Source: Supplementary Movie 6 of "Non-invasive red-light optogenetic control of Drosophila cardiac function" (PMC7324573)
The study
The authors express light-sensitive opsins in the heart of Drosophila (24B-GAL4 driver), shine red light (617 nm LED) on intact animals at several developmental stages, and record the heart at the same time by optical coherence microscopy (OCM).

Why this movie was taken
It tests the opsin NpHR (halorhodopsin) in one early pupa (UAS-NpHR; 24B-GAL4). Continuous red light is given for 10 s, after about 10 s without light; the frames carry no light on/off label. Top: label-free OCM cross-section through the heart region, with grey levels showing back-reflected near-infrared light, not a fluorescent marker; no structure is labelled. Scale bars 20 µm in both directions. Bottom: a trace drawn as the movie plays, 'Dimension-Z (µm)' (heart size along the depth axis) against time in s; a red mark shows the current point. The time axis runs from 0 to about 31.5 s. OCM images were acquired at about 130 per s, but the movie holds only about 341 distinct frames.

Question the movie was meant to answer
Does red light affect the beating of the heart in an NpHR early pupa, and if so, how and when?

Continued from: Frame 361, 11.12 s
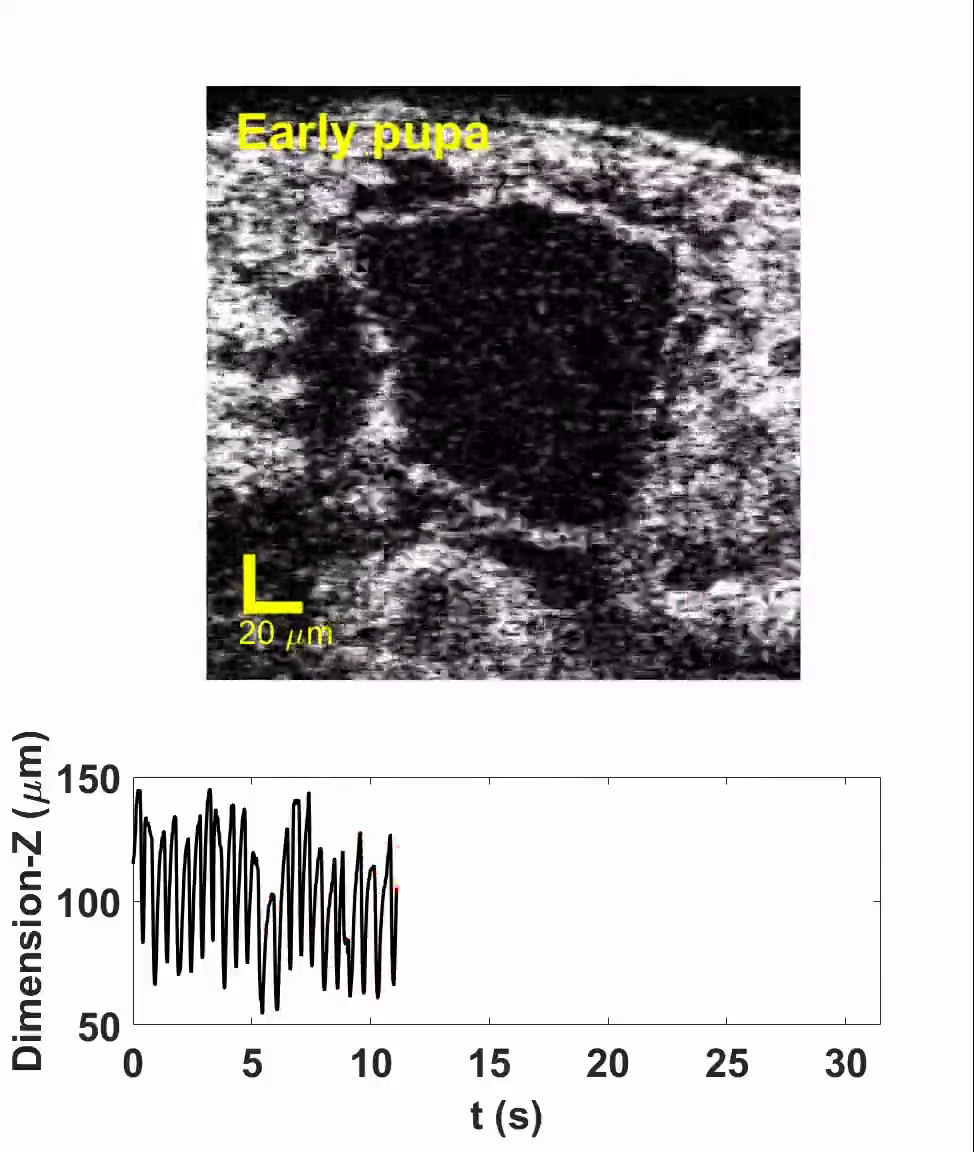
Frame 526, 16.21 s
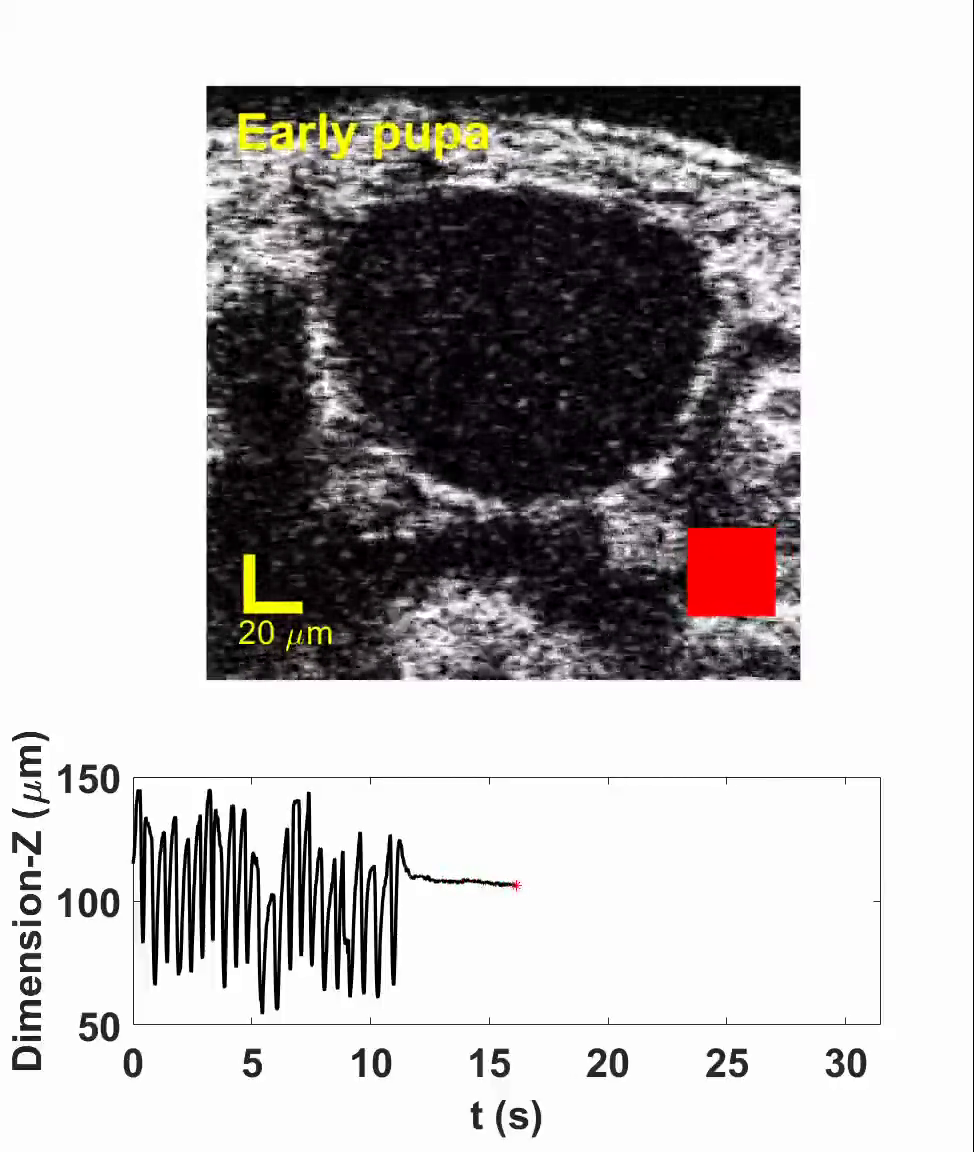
The heart has stopped beating and stays relaxed and open, as expected if NpHR hyperpolarizes the cardiomyocytes below firing threshold. A marker, almost certainly the light signal, comes on at about 11.2 s while the heart refills from its contraction at 11.0 s. Refilling runs on to about 124 µm, but the next beat never comes: depth sags to 110 µm over roughly half a second, then drifts down to 106 or 107 µm, missing about nine beats. No earlier pause in darkness came close to this. In other work, light on eNpHR stopped larval hearts and hyperpolarized cardiac muscle in some recordings, while larvae without the driver kept beating (PMC6789470).

The wall is thin and smooth, so this is diastolic arrest rather than sustained contraction. The sag is mainly a change of shape: the tube widens from about 123 to 135 µm, so its section loses only about a tenth of its area and the heart stays nearly full.

The surroundings change with the light too. Tissue beside the tube draws away within the first seconds and dark, probably hemolymph-filled, spaces open at its flank and beneath its floor. Body muscle also carries NpHR through 24B-GAL4, so its relaxation could slacken the body and let the tube settle wider and shallower; this is a guess. Recovery in darkness would strengthen the case for NpHR.

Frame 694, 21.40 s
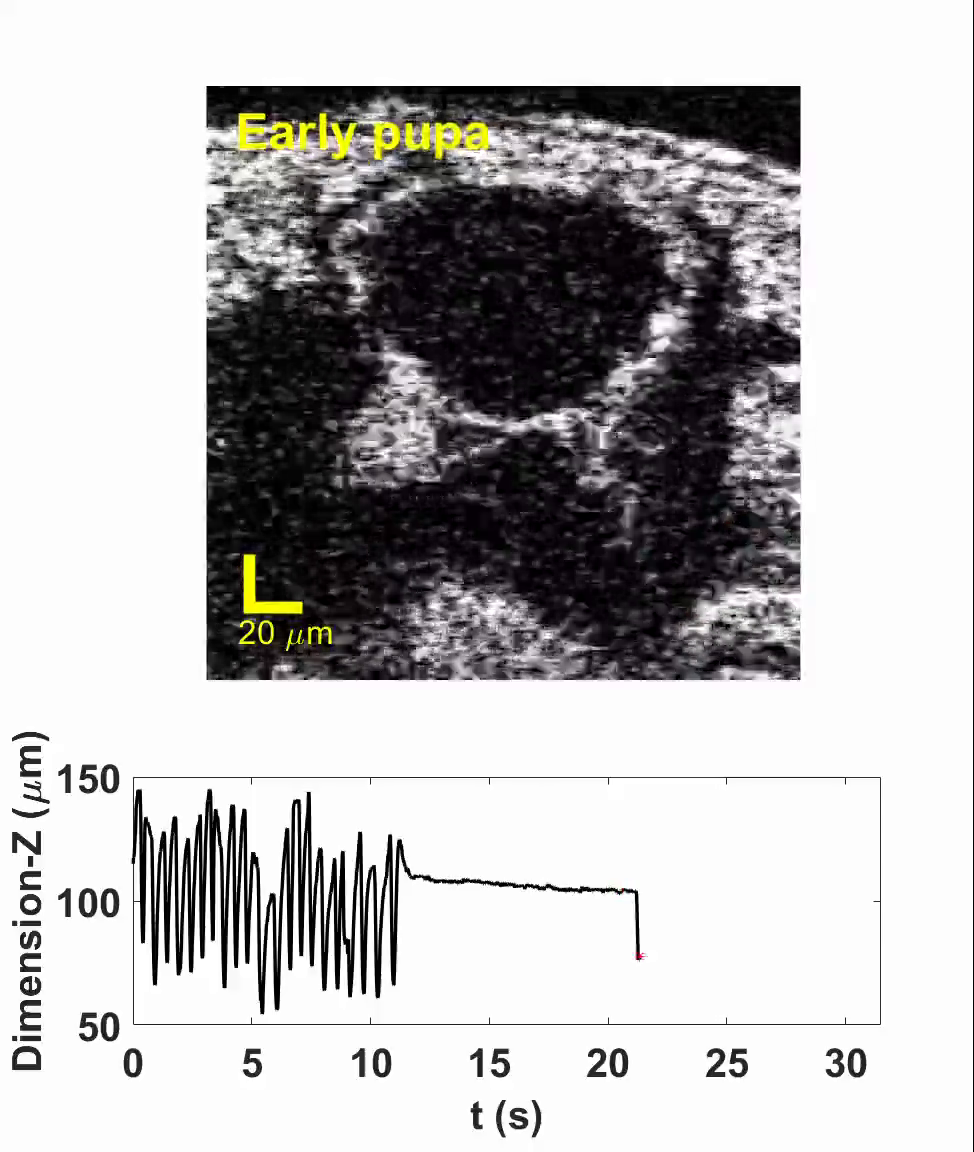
The heart stays arrested for as long as the marker is on, then contracts almost as soon as it disappears, so the block is reversible and tightly coupled to the light. Until about 21.2 s the wall remains thin and open, with depth only creeping down to about 104 µm and no partial beats. Within about 0.15 s of marker loss, depth falls to about 77 µm, the sides draw in and the wall thickens.

NpHR current probably ended within milliseconds, letting cardiomyocytes depolarize to threshold. Such a prompt beat suggests rebound: hyperpolarization may have activated depolarizing pacemaker current (Ih) and freed calcium channels from inactivation. Chance recovery is unlikely, and heat should dissipate more slowly, though opsin-free controls still matter.

The marker was on for about 10 s, from 11.2 to 21.2 s, and the arrest filled that time. This first beat is weak: it removes a little under half of the lumen's cross-section, against about three quarters in the last dark beats. Poor filling does not explain it well, because the arrested lumen was nearly as large in area as a normal filled one. The cardiomyocytes may instead have released less calcium, perhaps because the action potential was short or stores ran down without beating. One contraction does not yet show restored rhythm.

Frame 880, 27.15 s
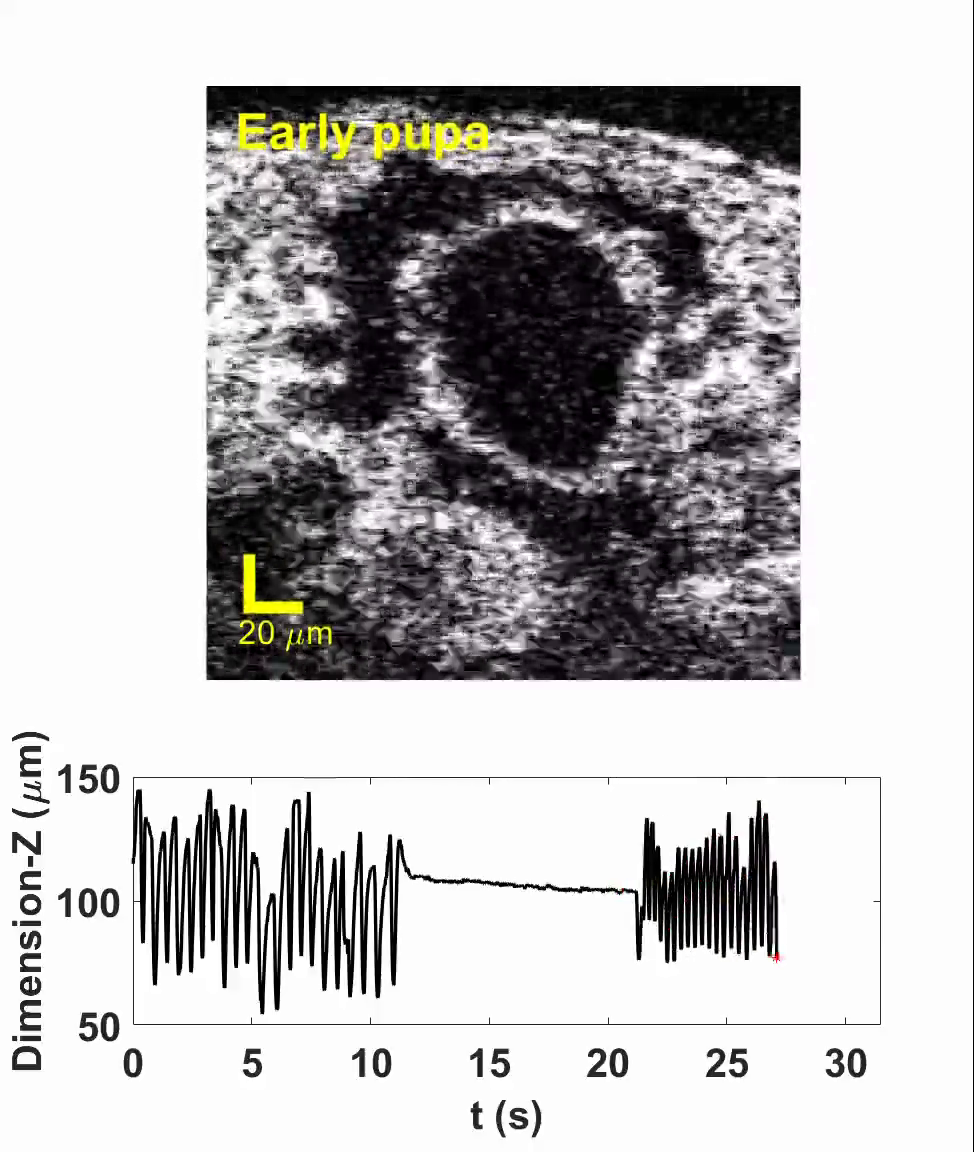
The heart has regained a sustained rhythm after the light and beats faster than before, fastest at the very start. Two weak contractions come within about 0.2 s of each other at restart, and the first half-dozen beats run at roughly 4 per second. Intervals then lengthen to about 0.31 s, so by now the rate is near 3.2 per second, against about 2 before light. In all, about 21 contractions fit between 21.3 and 27.2 s, with no further arrest.

A rate raised for several seconds yet already easing implies an after-effect that decays: perhaps chloride loaded during illumination, which makes chloride's reversal potential more positive, or lingering pacemaker current. In larval hearts that potential is already less negative than rest (PMC6789470), so leaking chloride could depolarize the cells. In brain slices potassium also surges outside cells after halorhodopsin is switched off (PMC10400552), which would excite too. Residual warming is possible.

Early beats are shallow, ending near 77 to 92 µm, and most later ones end near 76 to 83 µm, still short of the last pre-light beats (61 to 66 µm). Filling is generous, with peaks up to 140 µm, so shorter cycles may limit calcium reloading and emptying rather than relaxation. The tissue that had drawn away from the tube moves back and the dark space at its flank closes, the reverse of what accompanied the light.

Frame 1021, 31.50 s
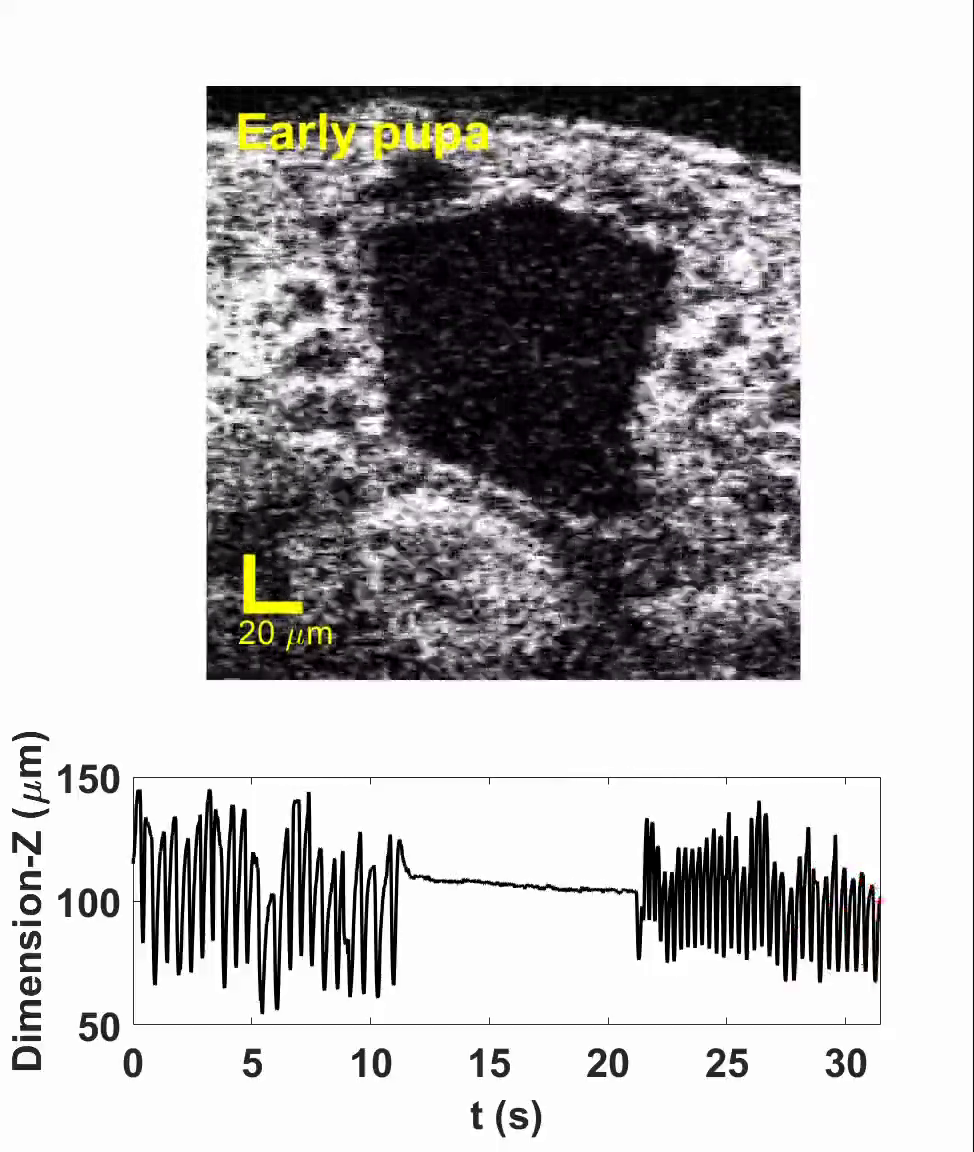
The heart keeps its restored rhythm to the end, while the post-light speeding continues to fade. Intervals lengthen from about 0.31 s at 27 s to 0.37 s and then about 0.4 s, roughly 2.6 beats per second, still above the 2 per second before light. This decline fits a decaying after-effect, such as exported chloride load or closing pacemaker channels, though cooling would look similar.

With longer cycles, many contractions reach about 67 to 73 µm instead of 76 to 83 µm and the lumen closes to a smaller area, consistent with better calcium reloading. Filling shrinks too: most late peaks lie near 105 to 113 µm and the tube is also narrower, so its filled section is about a tenth smaller than a few seconds earlier. The heart now works around a smaller size, perhaps because less hemolymph returns or because the tissue that has closed in around the tube, with the mass beneath pressing nearer its floor, leaves it less room.

At similar depths the tube is round while contracting and angular while reopening: circumferential tension rounds it, then the suspension probably pulls out the corners as tension fades.

In this NpHR pupa, light was thus accompanied by a reversible, relaxed arrest of about 10 s, then faster beating that faded. Opsin-free controls are still needed.

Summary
The early pupal heart is a muscular tube that pumps hemolymph by rhythmic contraction of its cardiomyocytes, with elastic suspension probably helping it reopen. From 0 to about 11 s, in the dark, it beat at roughly 2 per second. Filling reached about 103 to 145 µm in depth and contraction about 54 to 84 µm, with the wall thickening into a ring. Beat size varied before any arrest, notably near 5.4 to 6 s. The light marker came on near 11.2 s, during refilling from a contraction at 11.0 s. The heart filled to about 124 µm, sagged to 110 µm while widening, and stayed relaxed and thin-walled for about 10 s as its depth crept to 104 µm; tissue beside it drew away meanwhile. This fits NpHR pumping chloride inward and holding cardiomyocytes below threshold, although voltage was not measured. The marker went off near 21.2 s and the heart contracted within about 0.15 s. It then beat at about 4 per second, slowing to 3.2 per second by 27 s and 2.6 per second by 31.5 s.

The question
Yes: in this pupa, red light was accompanied by a complete, reversible arrest in the relaxed state. The 11.12 s frame shows the heart refilling in the dark from its last beat; 16.21 s shows an open, still heart with the marker present; 21.40 s shows the first contraction just after the marker disappears; 27.15 and 31.50 s show sustained recovery. The movie answers clearly whether, how and when beating changed: the arrest spans the marker, about 11.2 to 21.2 s. It only partly establishes the cause, because it has no opsin-free illuminated animal. Other evidence supports NpHR: brief red pulses drove beats instead of stopping them in the paper's early pupa with the excitatory opsin ReaChR, and in larvae light arrested eNpHR hearts but not those of parental lines without the driver (PMC6789470, yellow light).

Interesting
1. The heart restarted at once, beat fastest straight after light, then slowed. Rebound through pacemaker current or calcium channels may start it, and chloride loading, with a potassium surge as in brain slices (PMC10400552), may prolong it. Another NpHR pupa showed a smaller overshoot after 10 s of light (about 1.9 to 2.4 per second), but one lit for 1 s showed none, which favours something that builds up. The speeding is clear; the mechanism is a guess. Test by blocking Ih, recording voltage and chloride, and illuminating opsin-free pupae.

2. The arrested heart was shallower than most filling peaks but also wider, so its section lost only about a tenth of its area. Light mainly changed its shape, as neighbouring tissue drew away and dark spaces opened; these largely reversed after light. Silencing of body muscles by 24B-GAL4 could explain this. The changes are well supported, the cause uncertain. Test with heart-restricted drivers such as Hand- or tinC-GAL4.

3. The first beats after arrest were weak although the lumen was well filled: the first removed a little under half of its cross-section, against about three quarters before light. Reduced calcium release or store content could explain it, but a change in contraction along the tube cannot be excluded. Confidence is moderate for the weakness, low for the cause. Test with calcium imaging and OCM at several positions along the heart.

